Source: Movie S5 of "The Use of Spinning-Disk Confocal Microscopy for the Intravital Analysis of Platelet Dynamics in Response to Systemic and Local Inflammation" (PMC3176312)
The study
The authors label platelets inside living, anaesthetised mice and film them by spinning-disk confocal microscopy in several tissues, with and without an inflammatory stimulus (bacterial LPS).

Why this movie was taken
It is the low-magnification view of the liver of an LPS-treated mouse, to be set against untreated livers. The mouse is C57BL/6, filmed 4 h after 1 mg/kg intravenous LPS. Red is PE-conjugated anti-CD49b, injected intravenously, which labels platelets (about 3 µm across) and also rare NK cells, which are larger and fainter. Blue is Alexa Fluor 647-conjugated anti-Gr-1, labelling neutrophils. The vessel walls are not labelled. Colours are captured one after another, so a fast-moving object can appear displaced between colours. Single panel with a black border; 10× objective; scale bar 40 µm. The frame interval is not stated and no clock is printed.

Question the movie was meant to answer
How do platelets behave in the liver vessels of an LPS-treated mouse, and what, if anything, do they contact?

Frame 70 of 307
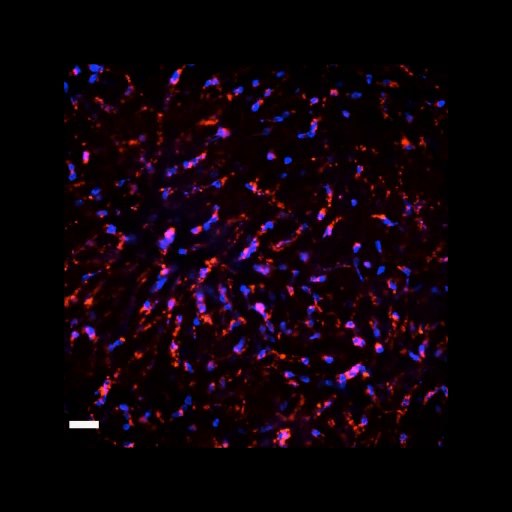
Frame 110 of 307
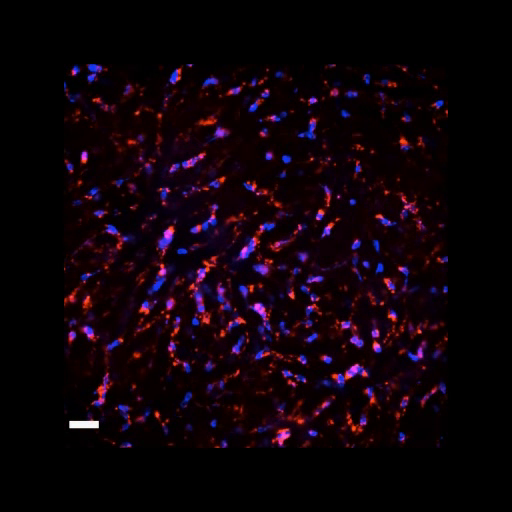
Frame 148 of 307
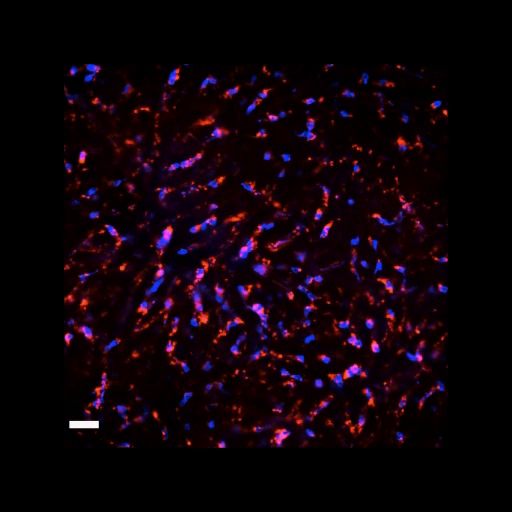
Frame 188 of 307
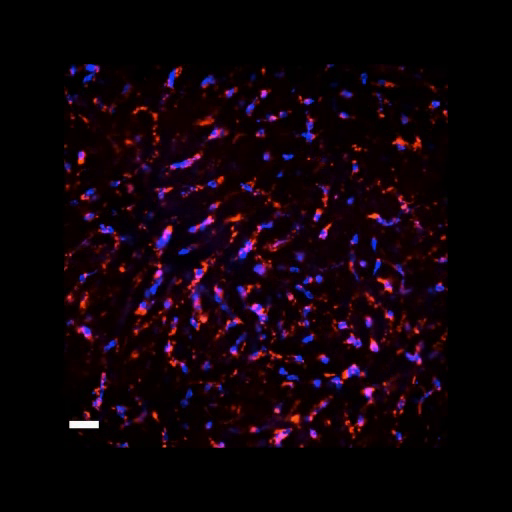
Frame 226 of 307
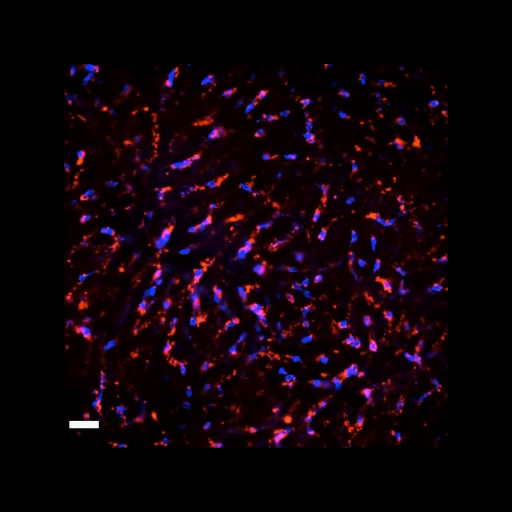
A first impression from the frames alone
A stout platelet-rich body becomes a thin, straight strand carrying both Gr-1 and CD49b, about 45–50 µm long. In the frames, a broad CD49b-rich body lies here at the start. It thins by about frame 90–122. From about frame 157 to the end the site holds a narrow, nearly straight line carrying Gr-1 as well as CD49b. The strand is thinner and longer than a normal neutrophil and survives many changes of image, so it is not a moving platelet. Established: activated neutrophils in LPS-treated liver can release DNA traps, and flow can draw out long membrane tethers. Inference: the strand could be a stretched neutrophil or file of neutrophils, a flow-drawn tether, or trap material carrying neutrophil membrane and platelets. The notes report the thinning but not the later Gr-1-positive strand.

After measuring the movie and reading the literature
Clinging neutrophils lengthen as attached platelets spread and thin
In an inflamed mouse liver, one thin body of neutrophil material that was there from the start grew from about 39 to 53 micrometres, probably two or three neutrophils lined up in a tiny vessel, while the clump of platelets that had partly hidden it spread out and thinned.

What cannot be tested comes first: this movie has no nuclear, endothelial, Kupffer or extracellular DNA label and no clock, and the strand is one case. Cell number, cause and rate are therefore open.

The first reader saw a stout platelet-rich body turn into a thin strand carrying Gr-1 and CD49b. The end state is real, but the transformation is largely an effect of overlay. In Gr-1 alone the narrow curved line is there from the first images, 39.5 µm long at frame 7. A bright platelet aggregate lies across its middle and makes the merged image look stout.

Two things do change. The Gr-1 body lengthens from 39.3 to 53.4 µm after drift removal, at thresholds 40–80 but not at 100, so the new part is dim. The CD49b width falls from 10.4 to 3.2 µm, while total CD49b rises mid-movie and ends about 13% below its start: the aggregate grows, then breaks into beads, a lower clump and a side spur. Half the lengthening is reached at frames 97–109 and half the narrowing at frame 157, so platelet loss does not explain most of the lengthening.

This is not a field-wide behaviour. Of 79 Gr-1 bodies matched early to late, 4 lengthen by at least 10 µm and 4 shorten by as much.

The strand carries 2.2–2.7 compact neutrophils' worth of Gr-1 at nearly cell brightness, in two bright segments with a dimmer neck. None of 62 early or 51 late compact bodies carries as much, but 10 of 88 early bodies up to 30 µm do. Two or three neutrophils end to end fits best (about 65%); one very elongated cell is the main rival (about 23%). A tether or a trap should not have near whole-cell Gr-1 brightness (inference). Platelets lack Gr-1.

Long narrow Gr-1 bodies recur in both two-dimensional LPS movies opened, S7 and S10, but the full sequence recurs in none of five. None was seen in sampled untreated frames, which hold few neutrophils.

The paper already says that platelets coat and bridge neutrophils in aggregates that grow and slough off, and pictures elongated platelet-bearing neutrophils (Figs 2, 3) and neutrophils end to end (Fig. S6). Kupffer cells, unlabelled here, may hold part of the aggregate (Fig. S5). Only the time course of this one strand is new.

Decisive test: nuclear, endothelial and extracellular DNA labels in a 20–40× z-stack. Two or more nuclei mean a file; one, a stretched cell; DNA outside cells, a trap. Low interest.

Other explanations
1. One stretched neutrophil, perhaps with a drawn-out tail (about 23%). For: S10's single-looking rod, S7's thinning cell (minor axis 9.0→6.5 µm), the dim neck, and up to 10 of 88 bodies ≤30 µm with as much Gr-1. Against: 2.2–2.7 compact cells' worth of Gr-1. Test needed: a nuclear label; cannot be run.

2. Flow-drawn membrane tether or trail (about 4% for the whole strand; possible for the neck or tip). Against: near whole-cell Gr-1 brightness, and long from the first image. Test needed: higher resolution.

3. NET material (about 4%). For: NETs occur in endotoxaemic liver sinusoids (PMC10897202, PMC4221155). Against: cell-like Gr-1; in PMC4221155 the liver forms were spot-like or fragments. Test needed: DNA, histone or elastase label; cannot be run.

4. Focus or display artefact making the lengthening (about 3%). Drift and repeated frames are removed and length rises at thresholds 40–80, but not at 100. The field shows as many shortening as lengthening bodies (4 and 4 of 79), which argues against a field-wide focus change but not a local one.

5. Platelets acquiring Gr-1 (under 2%): blue is a continuous line, red is beaded; blood platelets are Gr-1 negative in Fig. S4.

Separate rival for the platelet anchor: an unlabelled Kupffer cell may hold part of the aggregate or side spur. Fig. S5 shows Kupffer depletion cuts aggregates more than neutrophil depletion. Not testable here.

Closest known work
Nearest: PMC3176312 (source, opened): same platelets on neutrophils, expansion and shedding, elongated Gr-1+ bodies pictured. Left as new: only the time course of one strand (39→53 µm, lengthening before CD49b narrowing).
PMC10897202 (passages opened): LPS endotoxaemia, liver sinusoids, polarised and non-polarised neutrophils releasing vesicles and NETs live, anti-CD49b platelets; differs in labelling NET parts and in not describing (in the passages read) a 50 µm Gr-1 file.
PMC4389265 (passages opened): NETs line liver sinusoid walls in bacterial infection; neutrophils crawl in sinusoids.
PMC4221155 (passages opened): LPS mice at 24 h, 20 mg/kg; linear anchored NETs in cecal venules, spot-like or fragmentary in liver.
PMC4928115 and PMC8230032 (abstracts only): tethers 2–30 µm or about 20 µm long in rolling neutrophils. PMC13419584 (abstract only): neutrophil deformation in lung capillaries.

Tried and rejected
A first crop at the wrong place missed most of the strand; redone. Late arrival of Gr-1: rejected. Thinning as mainly net CD49b loss: rejected (net fall about 13%, within a mid-movie rise). Drift and repeated frames as causes: rejected. Lengthening as a field-wide trend: rejected (4 of 79 lengthen, 4 of 79 shorten). The strand as unique in length: rejected (9 of 143 early and 12 of 141 late bodies are ≥35 µm; 3 and 2 reach the strand's own length, a count that includes it). Deciding file against single cell by Gr-1 amount: depends on the size cut, so not decisive. Length at threshold 100 went against lengthening. S10's fall to 27 µm follows dimming at a fixed threshold and is reported, not explained.

